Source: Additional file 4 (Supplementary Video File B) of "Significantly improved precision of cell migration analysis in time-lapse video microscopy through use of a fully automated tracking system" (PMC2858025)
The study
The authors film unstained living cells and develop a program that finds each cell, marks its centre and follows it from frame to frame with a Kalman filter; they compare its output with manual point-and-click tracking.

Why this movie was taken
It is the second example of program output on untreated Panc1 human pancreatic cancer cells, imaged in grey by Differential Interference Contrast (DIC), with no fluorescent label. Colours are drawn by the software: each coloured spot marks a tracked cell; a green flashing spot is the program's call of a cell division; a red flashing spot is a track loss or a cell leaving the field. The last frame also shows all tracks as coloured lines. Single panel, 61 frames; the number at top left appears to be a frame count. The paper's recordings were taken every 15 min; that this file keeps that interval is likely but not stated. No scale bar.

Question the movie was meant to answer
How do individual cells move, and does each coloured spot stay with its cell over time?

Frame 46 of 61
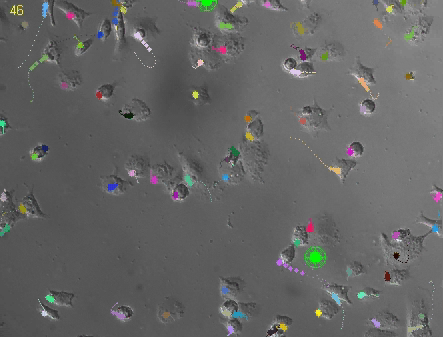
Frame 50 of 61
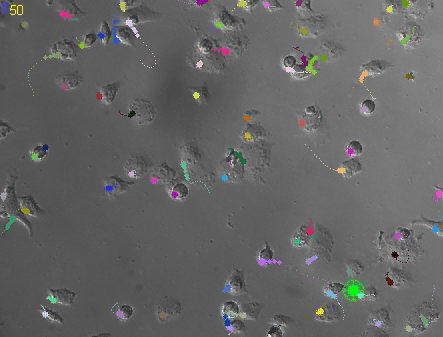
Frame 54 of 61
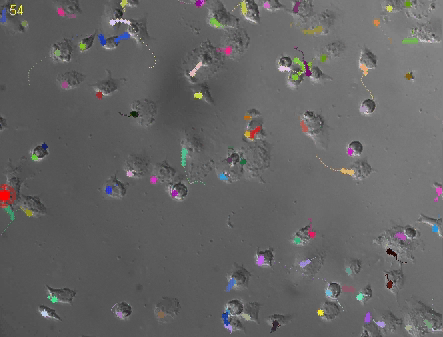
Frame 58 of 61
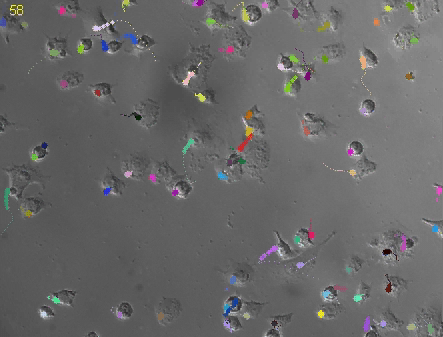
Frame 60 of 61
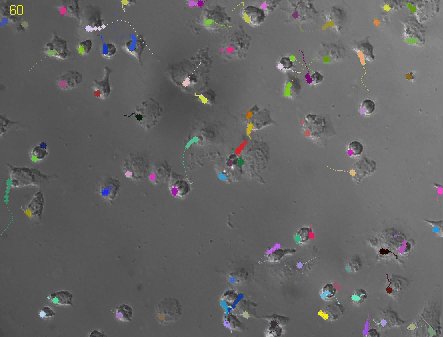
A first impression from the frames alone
A sphere resting on a flat cell loses its outline, leaving a dark knot, as the host extends and advances. Seen: a smooth sphere sits over the flat cell from the low 40s, is clear at frame 52 and has no round outline at frame 54. A compact dark, bright-edged knot then persists inside one granular body to frame 60, while that body lengthens and advances toward the isolated central cell. Established: human pancreatic tumours can contain entotic cell-in-cell structures. Inference: this could be internalisation, collapse and death on top of the host, or respreading over it. The timing also raises the possibility that the change released or triggered host migration.

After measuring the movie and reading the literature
Round cell on a flat cell suddenly collapses
In one event in a film of pancreatic cancer cells, a round body on or in a flat cell shrinks within one frame to a small dark knot that stays with the flat cell, but the flat cell had already started to advance, so the collapse did not set off its movement.

What cannot be tested here comes first: whether the round body died, and whether it was inside the flat cell. There is no death dye, membrane label or z-series.

The first reader saw something real. A smooth round body sits over a broad flat Panc1 cell from about frame 38 to frame 52 and has lost its outline at frame 53. Its dark half fluctuates between 54 and 88 pixels before the change, is 76 at frame 52 and 41 at frame 53. Later values are smaller but partly hidden by a tracker spot. Two clear round cells show no such drop. A small dark knot continues along the sphere's path inside the moving flat cell to frame 60.

The order of events contradicts the idea that the collapse released the host to migrate. The host's front is at 22 pixels through frame 50, 25 and 31 at frames 51 and 52 while the sphere is intact, and 35 at frame 53. The sphere had been moving that way since about frame 41.

The sphere's fate is less certain. Of 11 rounded bodies inspected in this movie, eight stayed round, one divided, one flattened in a single frame, and only this one left a compact knot. Thus two of three outline losses were not collapses, which counts against reading outline loss as engulfment. A sphere on another flat cell persisted to the end, as did two touching flat cells in the other Panc1 movie, where none of nine sites left a knot. The retained knot, and a texture footprint that does not jump at frame 53, make collapse of a dying body more likely than respreading, about 50% against 28% by my judgement. A cell spreading within the host's outline would escape that area test.

All four source figures were viewed, and the text and supplements searched; none describes this event. The movie is labelled untreated, yet its 60 frames match two SPC-treated sequences and not the 63-frame untreated one, so treatment is uncertain.

The nearest opened paper films inner cells shrinking to remnants in adherent A431 and MCF7 hosts, over stages lasting hours. Entosis is also known in pancreatic tumours and BxPC3 cells. What might be new is only the speed, one frame, in one Panc1 event. That speed argues for abrupt death, deflation or respreading rather than slow digestion (inference). This is one unlabelled event, probably of a known kind; membrane labels and a z-series would decide.

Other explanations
1. Respreading or mitotic exit over the host (about 28%). For: sphere K loses its outline in one frame (30 to 31) and flattens; sphere J divides and respreads at 23-30: 2 of the 3 outline losses in this movie. The granular rear of the target body could be a respread cell. Against: no compact knot was seen in J or K, no second cell is resolved by frame 60, and the footprint does not jump at 53. A cell spreading within the host's outline would escape that last test.
2. Classical slow entotic degradation as the sole account (about 10%). For: inner cells shrink to remnants. Against: published stages last about 1, 7, 3 and 3 h, while this takes one frame, 15 min if the paper's interval applies.
3. Fusion, or a large vacuole or bleb that empties (about 8%). Fits the abruptness and ring; less easily the separate round body seen earlier.
4. Optical artefact (about 4%). Disfavoured by negligible drift and by stable spheres B and C. A local change in height of the sphere is not excluded.

Separate causal claim: collapse triggers host migration (under 5%). In this 1 event the front advances at 51-52 while the sphere is intact.

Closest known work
- PMC5624876, nearest (opened, passages): time-lapse of entosis in adherent A431 and MCF7. Same: a round cell in a flat host shrinks to a remnant and the host flattens again; 9 of 13 inner cells were degraded and 4 exited. Differs: internalisation was proven in these cultures, other lines, stages lasting hours. Left as new: only a possible Panc1 case with a one-frame collapse.
- PMC7452867 (opened, passages): entotic cell-in-cell structures in pancreatic cancer. Fixed tissue, no dynamics.
- PMC12524069 (opened, passages): states that BxPC3 pancreatic cells show spontaneous entosis when adherent. Not Panc1; no single collapse found in the passages.
- PMC6695441 (opened, passages): non-professional cells engulf dead neighbours; cites homotypic cannibalism in pancreatic cancer (Cano 2012, not opened).
- PMC3006339 (abstract only): slippage versus death in drug-arrested rounded cells; relevant to the respreading rival.

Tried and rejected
- A radial-gradient ring fit jumped onto the bright crescent inside the sphere; not used.
- The first texture mask merged with the isolated cell from frame 51; not used. The repeat cuts at y=85 and x=217 and clips the body, so only the lack of a jump at frame 53 is used.
- DIC line integration was too streaky to show internalisation.
- White-spot tracking failed; the spot was rarely isolated.
- Ray-front values of 4-6 px at frames 41-45 are failed detections.
- Dark area at flattening control K returned zero at every frame, so that case rests on inspection only. Controls E, F and G are covered by spots. Controls A and D are noisy: A is 39-60 px and D is 54-70 px with one value of 32.

